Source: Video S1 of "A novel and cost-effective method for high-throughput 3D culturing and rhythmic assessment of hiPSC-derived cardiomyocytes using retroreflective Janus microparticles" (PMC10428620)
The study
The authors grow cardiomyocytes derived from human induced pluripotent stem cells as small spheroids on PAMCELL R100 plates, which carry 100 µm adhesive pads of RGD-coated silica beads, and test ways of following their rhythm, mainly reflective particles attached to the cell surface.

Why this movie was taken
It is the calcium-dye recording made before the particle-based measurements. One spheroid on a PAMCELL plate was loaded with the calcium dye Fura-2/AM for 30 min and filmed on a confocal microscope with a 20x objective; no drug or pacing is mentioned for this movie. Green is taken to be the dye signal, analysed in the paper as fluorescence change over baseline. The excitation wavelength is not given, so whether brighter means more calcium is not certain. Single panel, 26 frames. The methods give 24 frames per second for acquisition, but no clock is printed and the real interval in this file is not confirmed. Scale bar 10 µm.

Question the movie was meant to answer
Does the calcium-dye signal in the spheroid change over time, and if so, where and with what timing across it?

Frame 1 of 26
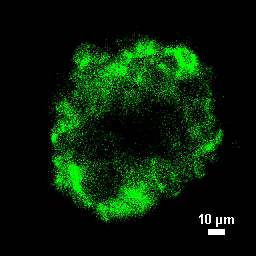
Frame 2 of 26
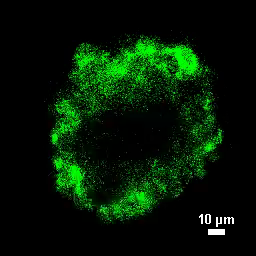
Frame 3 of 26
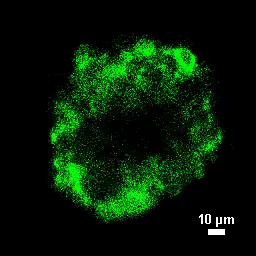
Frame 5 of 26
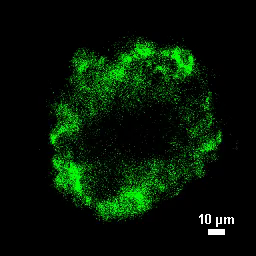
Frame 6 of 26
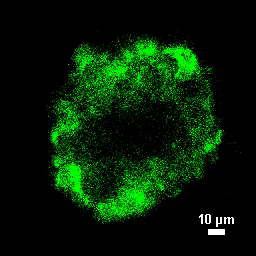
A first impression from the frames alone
The time order may be ambiguous: 2.4 frames per beat if the brightest-cluster side is read first, about 1.7 frames with a reversed waveform if it is read last. Seen: dips recur at about frames 2, 5, 7, 10, 12, 14, 17, 19, 22, 24 and 26. At 2, 14 and 26 the broad-cluster side dims first in frame order, across a straight border. Arithmetic: 5 cycles in 12 frames is 1/2.4 per frame, and its alias is 7 cycles in 12 frames (1.71 frames per beat). Reading the lines in the opposite order pairs with that alias and gives a similar picture: the two cases predict about 0.42 and 0.58 cycle of phase difference across a full frame height. Reversal would turn the fast fall and slow recovery into a slow fall and fast recovery, and would put movement before the dimming. The argument that this is an inverted calcium transient therefore rests on an assumed scan direction. Conversely, no frame shows several bright and dim bands, so if the lines are read in sequence, beats much faster than one per frame are unlikely.

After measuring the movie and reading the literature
Movement after dimming settles the time order
In one movie of a single beating heart-cell ball, dimming that seems to roll down the image is best explained by line-by-line scanning of a nearly common beat, and because all six rim regions measured move just after they dim, the frame order can be read forward, although the seconds per frame stay unknown.

What cannot be tested comes first: the file carries no scan direction, line time or wavelength, no second dye movie exists, and only one spheroid was filmed. Cause and dye sign below are therefore inferred.

The observation holds. The dye dims about every 2.42 frames, with the lower rim dim first in frame order in all three named frames. The alias arithmetic (2.42 or 1.71 frames per beat) is correct. The proposed test is not useful: it predicted 0.42 or 0.58 cycle across the frame, and I measure 0.22 ± 0.03. Simulations give about that value for top-first scanning over 50% of the interval and for bottom-first over 38%. So the image height fills only part of each interval, and slope cannot give direction. Nor does the absence of several bands rule out faster beats.

Movement can give direction. Folding each row at its own time, motion onset follows the brightness fall in 6 of 6 rim regions (+0.02 to +0.10 cycle), and brightness recovers after motion ends in 6 of 6. Pooled lags keep their sign when any of 11 beats is left out. Of region-frame samples near onset, 10 were dim but still and none bright but moved. A synthetic movie with motion imposed before the fall returned 0 of 6, so the onset test can fail; the offset test had no such control.

Read forward, this is ordinary excitation-contraction coupling with dimming as the calcium rise, as expected for Fura-2 excited near 380 nm. Read backward, contraction ends before a bright upstroke; or, if dim is calcium, calcium rises slowly, movement begins before that rise is half complete, and calcium falls abruptly after relaxation. I put forward order at 0.9.

The row lag is most likely scanning (0.85): it follows rows, and displacement shares it (0.29, 0.23-0.36). A true wave would travel about 0.7 mm/s at a 1 s beat, far too slow for conduction. Against a pure scan: a small column tilt excludes zero, the lowest rows bend back, fronts are not perfectly straight, regions still differ by 0.06 cycle, and one of two measurable camera controls had a non-zero slope. A small real phase spread may be present.

The paper says only "synchronized" transients and plots none in the figures opened. Its 0.85-1.26 s periods imply 0.35-0.52 s per frame, not 24 fps. The result is an imaging effect on ordinary physiology.

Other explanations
1. Bottom-first, 1.71 frames/beat: fits the slope equally well with 38% duty, so slope does not exclude it. Against: order of motion in 6/6 regions. About 0.08.
2. Global exposure with a real downward wave: supported weakly by column tilt, curvature and 0.48-0.54 spread. Against: about 0.7 mm/s at a roughly 1 s beat, far slower than cardiac conduction; row alignment; displacement lag. Not excluded if contraction is local. About 0.08. A small real phase spread on top of scanning is possible.
3. Same-direction faster alias (1.41 cycles/frame): needs about 16% duty and a frame interval near 1.5 s at a 1 s beat. The absence of several bands does not exclude it. About 0.15.
4. Motion or defocus making the dimming: the fall precedes motion and recovery outlasts it in 6/6 regions, though the smallest lag is only 0.02 cycle. May add to dip depth. About 0.05.

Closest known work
Nearest opened: PMC13289718 (passages): sequential row capture makes row number a time axis and distorts moving scenes. Same imaging effect; differs in using dual images for motion correction, with no heart cells, aliasing or dye sign. Left as new: only the use of contraction order to fix time direction and dye sign in this file.
PMC9970973 (opened): hiPSC-cardiomyocytes with synchronized calcium and contraction, light sheet, Fluo-4.
PMC10647603 (opened): calcium triggers contraction; Fura-2 described as fluorescing with calcium, which is less specific than and superficially against the dimming reading.
PMC2763293 (opened): Fura-2 at rest dim at 340, bright at 380 nm.
PMC1955438 (opened): deliberate confocal line scan in zebrafish blood flow.
PMC4290493 (not opened, abstract): spinning-disc calcium in whole heart.

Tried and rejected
The proposed slope test (0.42 versus 0.58): neither fits, and unknown dead time makes it non-diagnostic. Duplicates and saturation as causes: rejected. Noise autocorrelation (0.20 both ways) did not decide cropping versus downsampling. Kernel width 0.015-0.04 did not change the order. Searches on raster delay and aliasing found no matching cardiac case.

